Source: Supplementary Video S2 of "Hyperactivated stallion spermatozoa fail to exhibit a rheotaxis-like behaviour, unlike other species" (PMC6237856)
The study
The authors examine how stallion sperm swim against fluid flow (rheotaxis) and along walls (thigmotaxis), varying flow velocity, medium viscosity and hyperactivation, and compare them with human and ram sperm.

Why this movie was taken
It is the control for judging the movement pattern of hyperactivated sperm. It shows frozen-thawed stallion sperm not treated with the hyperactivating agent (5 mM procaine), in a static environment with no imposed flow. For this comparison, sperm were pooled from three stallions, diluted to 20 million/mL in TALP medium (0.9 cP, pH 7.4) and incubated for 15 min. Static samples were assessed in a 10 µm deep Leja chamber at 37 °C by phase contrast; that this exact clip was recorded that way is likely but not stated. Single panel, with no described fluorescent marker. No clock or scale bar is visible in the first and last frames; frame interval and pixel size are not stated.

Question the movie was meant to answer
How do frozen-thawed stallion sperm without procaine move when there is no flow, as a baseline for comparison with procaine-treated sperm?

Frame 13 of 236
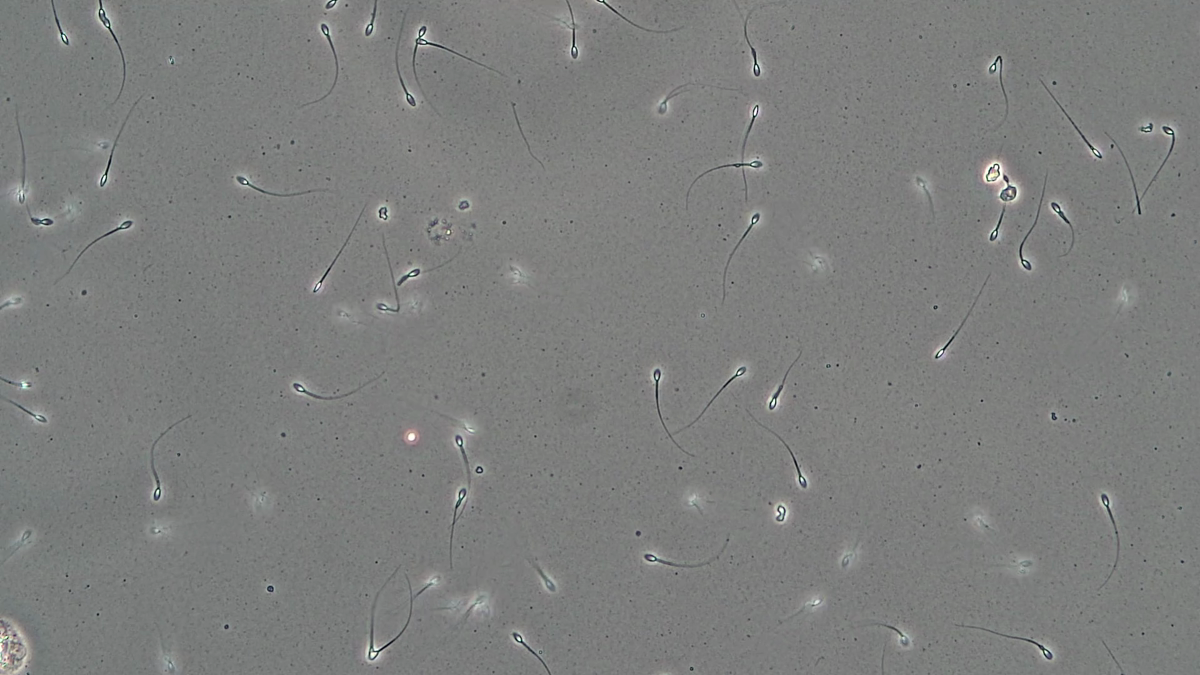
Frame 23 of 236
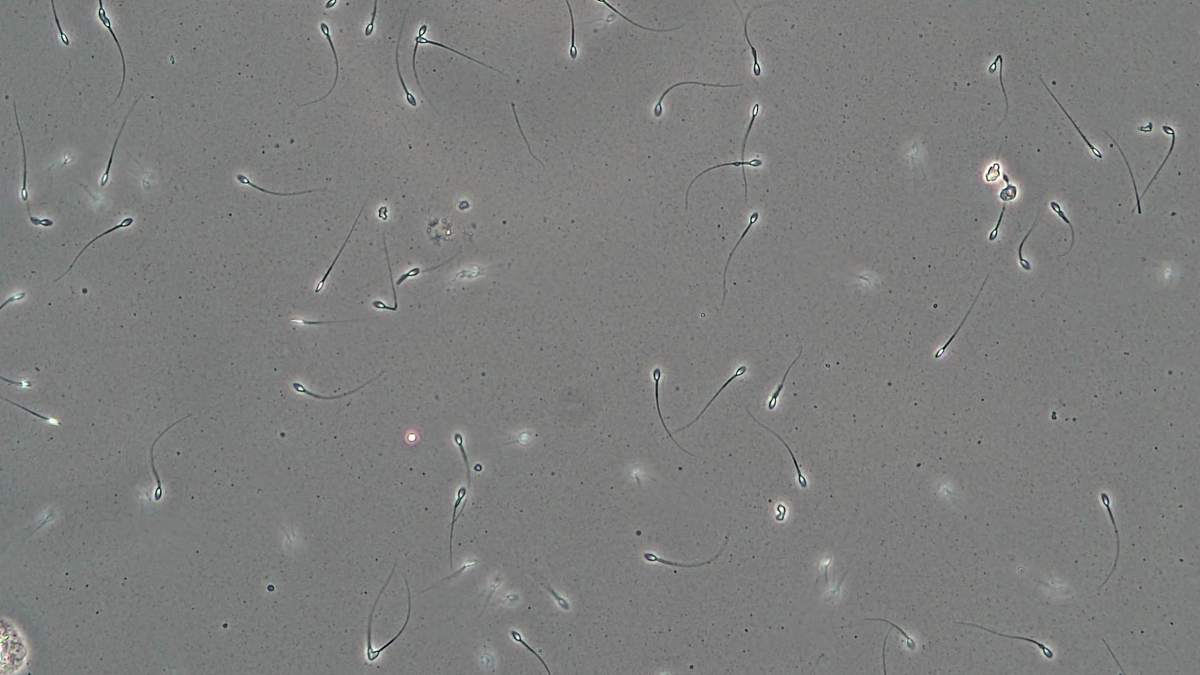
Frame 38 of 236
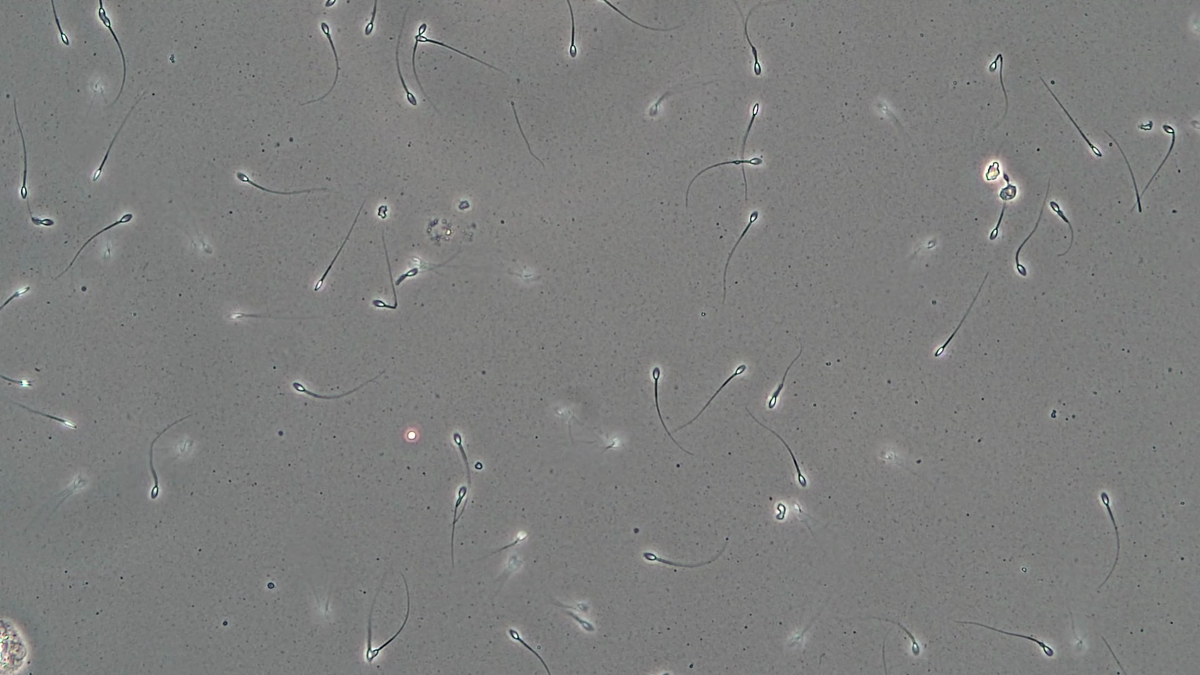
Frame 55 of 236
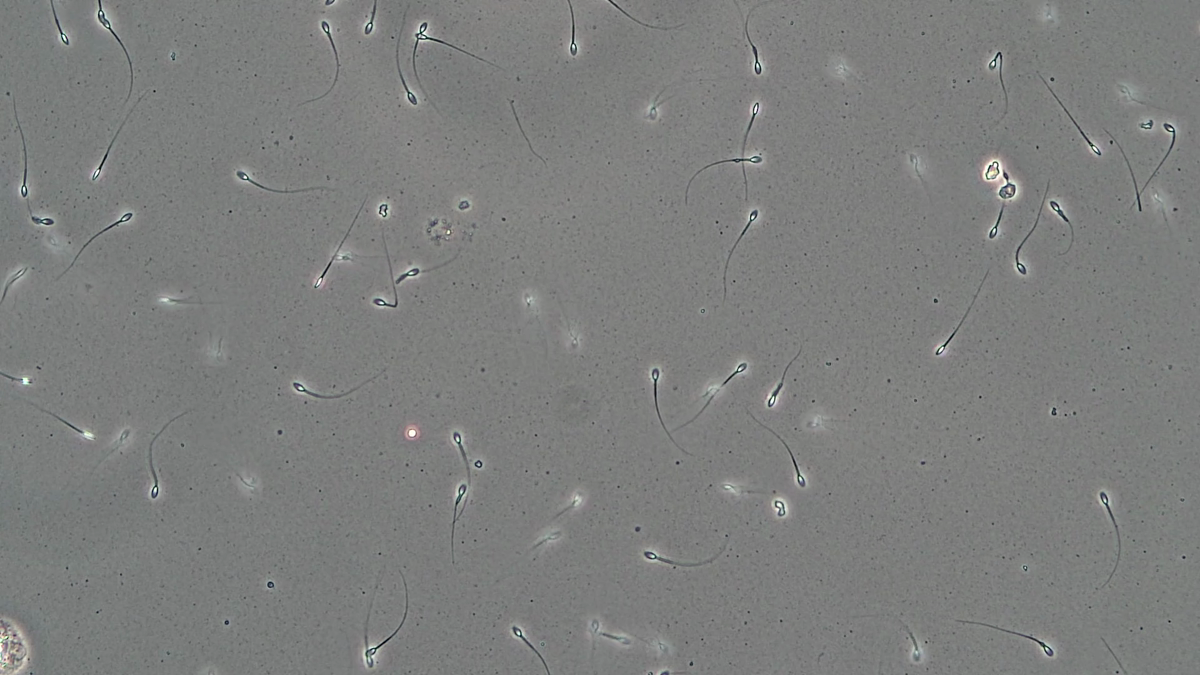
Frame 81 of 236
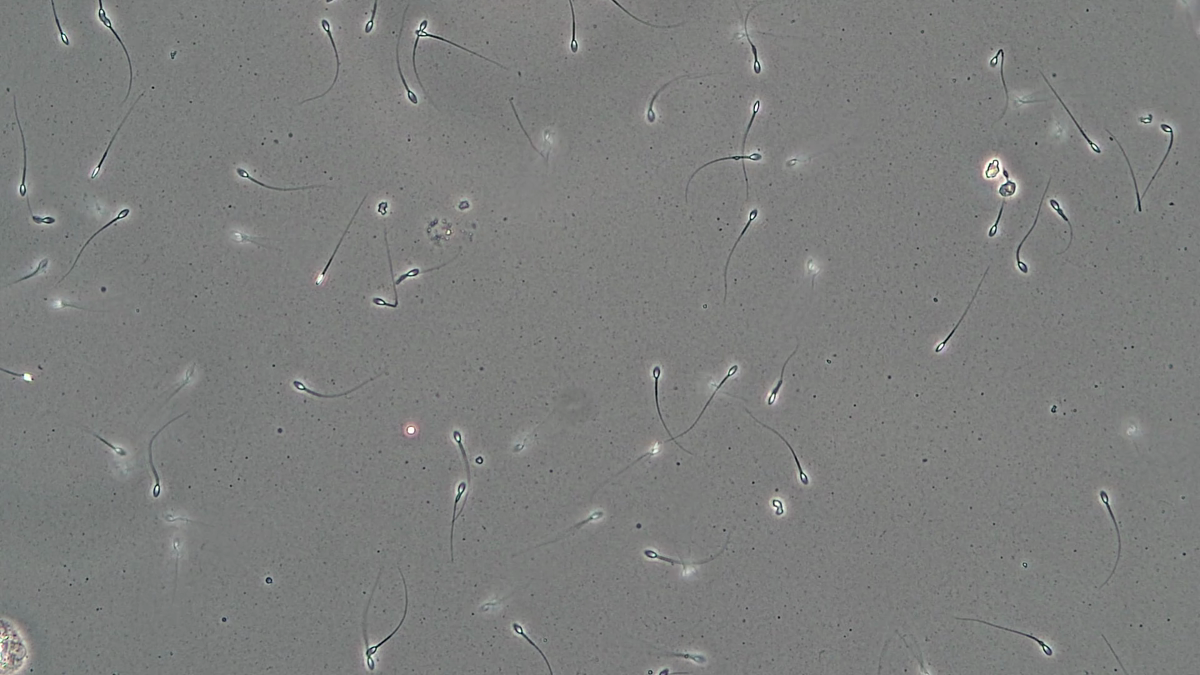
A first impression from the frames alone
One swimmer repeats nearly the same closed orbit, about once every 100 frames, and rejoins it after a different passage near obstacles. Seen: the cell goes leftward from the looped body, down, right and up again. On the left and lower sides the second lap (about frames 162-199) lies almost on the first (about frames 61-95), within about a tenth of a sperm length. A swimmer also climbs the right side of the same orbit near frames 21-27, about 100 frames before this cell does so at frames 121-128, so the lap shown before the looped body is probably the same orbit. That would mean about two laps, not one plus a start, and the cell came to the looped body already circling. The upper side differs: it brushes the looped body on one pass and goes above it, near an immotile head, on the next, yet the cell then rejoins its old track. Inference: turning is set by a stable intrinsic beat asymmetry plus a fixed distance from one wall, with little rotational noise, and is not reset by encounters. Identity is uncertain near frames 21-27 and 215-236, where another swimmer is close by.

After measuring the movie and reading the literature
A sperm circles the same ring twice
One untreated stallion sperm swims just over two laps around nearly the same circle, passing by stuck sperm and debris and still turning the same way, which is the ordinary circling of sperm near a surface.

One sperm in this control movie really does go round nearly the same ring. It climbs the right side, crosses a second swimmer near frames 18-24, brushes the looped body at frames 38-44, turns down the left, passes an immotile tail and comes round again. On the next lap it passes an immotile head and goes above the looped body before turning down the left. Linking supports one cell for frames 1-222, about 2.1 counterclockwise laps, so the first reader's guess about frames 21-27 was right. After frame 222 it overlaps another swimmer and cannot be followed.

The repeat is good, not exact. Complete laps have centres 3 px apart, but radius rises from 67 to 75 px and the same-angle gap is 9.6 px at the median and 20 px at most, about 0.1 to 0.2 of a sperm length. Intermediate windows put the centre up to 9 px away. Upward drift made the lower side look closer than it is. Missing source frames mean that the 100-frame period is not a true clock.

Is such a close repeat special? No. Constant turning plus this cell's own heading noise gives as close a match in 56% of simulations, and with the noise of two other circlers in 38% and 15%. Those two circlers, one in the opposite sense, wander more, and the focal cell was the neatest of three. Two fresh untreated cells in S4 also close about one circle.

The encounter claim must be narrowed. In this one cell, none of five passages reversed or stopped the turning. Turning did weaken at the first pass of the looped body, to the 2nd percentile of its own track, while the other four passages were within the 23rd to 94th percentiles. Contact is unproven, since the cell may have passed at another height.

The likely cause is a lasting one-sided beat near a surface, but waveform, rolling and wall distance were not measured. Mouse and bull studies already show circling of this kind, with handedness set by which side faces up and radius by beat asymmetry, and noise and obstacles have been studied in bull sperm. The source paper does not describe this orbit; its Fig S9 scores about 41% of untreated stallion sperm as hyperactivated, so asymmetric beating in a control is unsurprising. The finding is real but ordinary.

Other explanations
1) Two cells on one ring: excluded for frames 1-222 by continuous linking and eye checks; not excluded later. Under 3%.
2) Fluid carrying the cell round: immotile objects only drift smoothly upward and cells in the same field circle both ways. Under 2%.
3) Steering by obstacles: turning is present away from them too; the only unusual value is a weak dip at the looped body, which straightens the path and cannot make the circle. About 5%.
4) Closeness of the two laps is chance among noisy circlers: supported. The simulated lap gap is as small in 15-56% of runs, and this is the closest of 3 repeat circlers (the others have median gaps of 24 and 14 px), picked by eye. This is compatible with the best explanation and removes the special 'low noise' claim.
5) Drift or missing frames: they change the lower-side overlap and lap time, not the circle.

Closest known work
PMC4354980 (opened at passages), nearest: mouse sperm in shallow chambers that do not roll swim circles for seconds, clockwise or counterclockwise by which side faces up; radius attributed to beat asymmetry. Same behaviour; differs in species and in resolving head orientation and waveform.
PMC8387022 (opened at passages): non-rolling bull sperm swim 'diffusive circular paths', curvature proportional to beat asymmetry. Same mechanism and already includes wandering; differs in species and media.
PMC13187331 (opened at passages): bull sperm circling, its noise, and trapping by large pillars; untreated circling sperm showed no significant interaction with 50 micrometre pillars. Differs in species and obstacle type.
PMC6336149 and PMC8249298: abstracts only, theory of circle swimmers among obstacles and circular paths from planar asymmetric beats.
Left as new: only that one untreated stallion sperm does this past debris; no new mechanism.

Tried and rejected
Low rotational noise: rejected as unsupported by simulation. 'Encounters have no effect': weakened by the turning dip at the looped body. Template matching of immotile objects failed for most objects, replaced by regional registration. A four-movie batch run returned nothing and was replaced by checks. Automatic tracks in S3 and S4 include tethered cells and wrong links (one 'radius' of 573 px), so only the two S4 tracks seen in a check are used. Linking the left-hand circler across the frame gap is probable, not certain; its radius per lap ranges 31-47 px, which may reflect that link.

